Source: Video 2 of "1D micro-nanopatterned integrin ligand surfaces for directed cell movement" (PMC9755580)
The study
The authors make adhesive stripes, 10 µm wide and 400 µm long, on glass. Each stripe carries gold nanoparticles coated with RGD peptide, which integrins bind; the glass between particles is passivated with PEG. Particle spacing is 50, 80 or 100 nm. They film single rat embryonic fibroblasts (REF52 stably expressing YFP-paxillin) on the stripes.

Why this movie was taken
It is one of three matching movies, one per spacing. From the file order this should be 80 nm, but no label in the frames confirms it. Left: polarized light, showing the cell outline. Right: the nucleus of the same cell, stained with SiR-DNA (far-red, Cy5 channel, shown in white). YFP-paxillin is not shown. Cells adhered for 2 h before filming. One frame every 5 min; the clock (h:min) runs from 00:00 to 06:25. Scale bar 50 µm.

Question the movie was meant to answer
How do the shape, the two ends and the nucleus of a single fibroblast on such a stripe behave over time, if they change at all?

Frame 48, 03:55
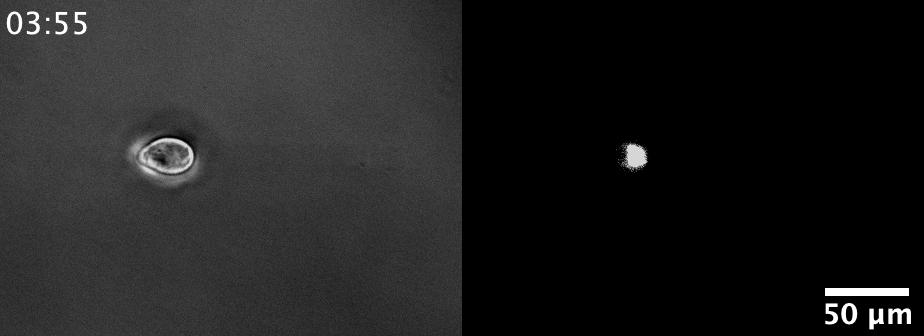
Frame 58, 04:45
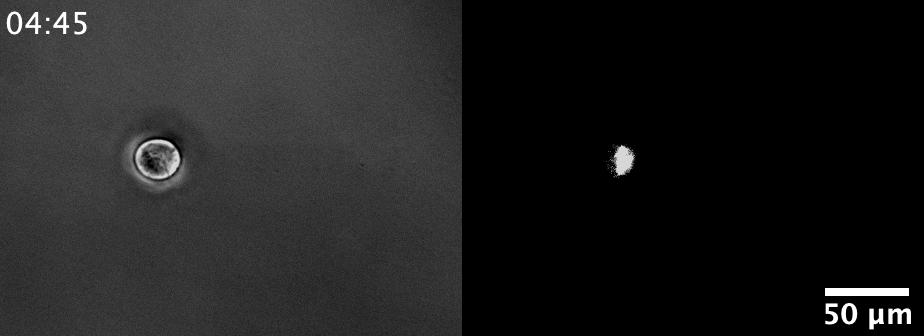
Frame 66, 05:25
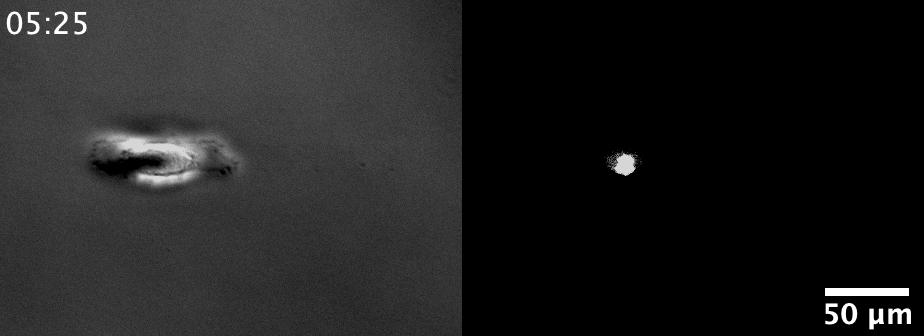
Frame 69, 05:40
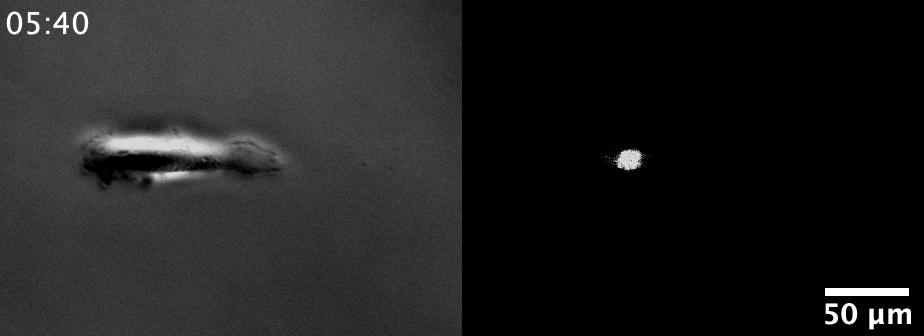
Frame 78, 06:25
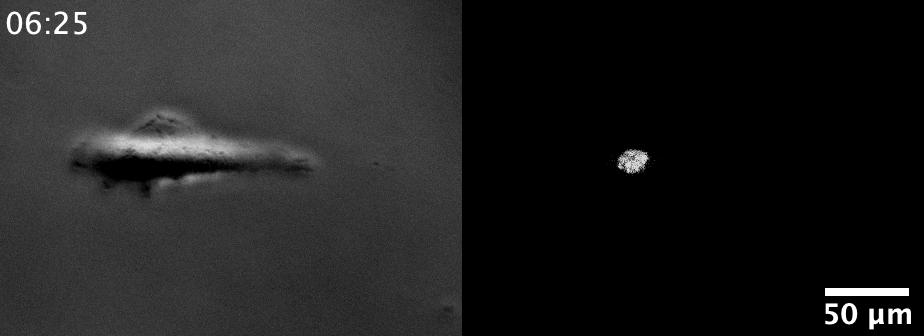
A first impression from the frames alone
The DNA bar collapses in place to a smaller central spot, which neither in-plane anaphase nor a simply rotated plate explains. Seen: the SiR-DNA bar across the stripe (about 11 by 18 µm) lasts until 05:00, becomes a compact spot about 11 µm wide at 05:05, and stays near the ball's centre through 05:15. The cell starts elongating in the same interval. Established: a metaphase plate is roughly a disc, so turning it should show a broader face, and one anaphase set on a spindle along the stripe should move toward a pole. Inference: this weakens the rotated-plate reading in note 9. It leaves three options: separation along the optical axis with half the DNA out of focus, a rod-like mass turned end-on, or chromosomes clumping at exit without segregation. The spindle could have turned from the stripe axis to near vertical just before anaphase. Saturation limits the size measurements.

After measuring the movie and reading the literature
Cell seems to leave mitosis without dividing
In two of three filmed fibroblasts on sticky stripes, the cell rounds up, its DNA forms a bar as in cell division, the bar shrinks to one central ball, and one cell with one visible nucleus spreads out again.

What is seen. The cell releases most of the stripe at 03:40 and rounds up. By 04:35-05:00 its DNA is a bar across the stripe, about 15.5 by 9 µm. Between 05:00 and 05:05 the bar becomes a spot about 10 µm wide, nearly in place; its core area falls 25-40% for two frames and then recovers. The cell squares off along the stripe, is slightly notched at 05:10 and respreads. No second DNA mass appears beside the spot at 8x gain. The observation is confirmed, with somewhat smaller sizes than the reader gave.

The sequence occurs in 2 of 3 cells with a DNA channel. Video1 rounds at 01:35, shows a bar at 01:50-01:55, a spot at 02:00 and then one oval nucleus. The Video3 cell retracts without bar or spot.

What is untested. DNA content, spindle axis and cause cannot be measured: at the transition 93-99% of inner-core pixels are clipped, and there is no depth or tubulin. Non-division is therefore an inference, about 65%. It rests mainly on Video1, where signal is 71k before and 117k late after, while Video3's non-mitotic retraction gives only a passing rise. Late nuclei in both cells have one outline and no second peak. Against it, dye uptake drifts, Video1 keeps rising to 130k, and the main movie's late nucleus is smaller than before in a cell that had not regained its full length. A lost or hidden upper daughter stays at about 25%.

The reader's objections to in-plane anaphase and to a simply turned disc hold. 'Half the DNA out of focus' is a weak test: a 10x/0.40 objective, presumably wide-field, would blur a stacked set into a rim. The rim does widen at 05:10, so vertical anaphase followed by failed cytokinesis stays open.

Likeliest cause, inferred at about 35%: the stain. SiR-DNA under 640 nm light entangles chromosomes and obstructs segregation and cytokinesis while early mitosis looks normal. Here it was used at 1:2000 with 632 nm light. Against this, 5-min imaging at 100 nM gave only 12-14% severe bridges, and they were stretched. Fibroblasts with poor adhesion also fail cytokinesis, but after furrowing and with two nuclei.

The source paper presents these two cells as rear retraction and nuclear translocation, and no passage found mentions division. The useful point is narrow: 2 of the 3 representative migration movies contain a mitosis-like rounding. Unclipped raw data, the later hours of the 15 h recording, z-stacks and an H2B-tagged control would decide the rest.

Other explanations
1. Near-vertical anaphase with both sets stacked, then cytokinesis failure and a shared or overlapping nucleus: about 20%, counted within the non-dividing 65%. For: narrower spot, rim peak and 22% dip at 05:05-05:10, then recovery. Against: both cells elongate along the stripe at that moment; late nuclei show no second peak, though stacking would hide one. 
2. Vertical division with the upper daughter lost or hidden above: about 25%. For: smaller late nucleus in the main movie; a 10x top view is poor at seeing it. Against: nothing seen leaving, Video1 signal and cell length do not fall. 
3. Mitotic slippage or clumping from another cause (adhesion, spindle): about 10%, also within the 65%. The 85 min round phase in the main movie allows it; about 25 min in Video1 argues against long arrest. 
4. Rod-like mass turned end-on: about 5%; the cell respreads at once, so exit is likelier. 
5. Focus or display artefact: about 5%. The shape change is large, and repeats in Video1.

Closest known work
Nearest: PMC10509460 (opened): SiR-DNA plus 640 nm light gives severe anaphase bridges that obstruct segregation, spindle elongation and cytokinesis. Same dye, similar light, normal early mitosis. Differs: human lines, confocal 63x, stretched bridges, low rate at 5 min. Left as new: only the form of the exit (one compact ball, one nucleus) in 2 rat fibroblasts on stripes. PMC4571092 (opened): about 20% of unattached dermal fibroblasts fail cytokinesis, but after furrowing and with two nuclei. PMC4949487 (opened): adhesion changes spindle tilt by only 5-10 degrees in HeLa, so it gives little support to a vertical spindle. PMC5962532 (abstract only): SiR-Hoechst G2 arrest. PMC6274067, PMC13672370 (abstracts only): slippage gives tetraploid cells.

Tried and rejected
Second DNA set beside the spot: none at 8x gain. Halving by integrated signal across the transition: defeated by clipping. Rim offset as a sign of a displaced second set: 0.3-2.5 px at frames 62-63, no larger than before. Two-lobed late nucleus: not seen, but a vertical stack would escape this test. Duplicate frames: none found. Automatic cell length jumps by 10-20 µm and more in Video1, so it is used only coarsely.

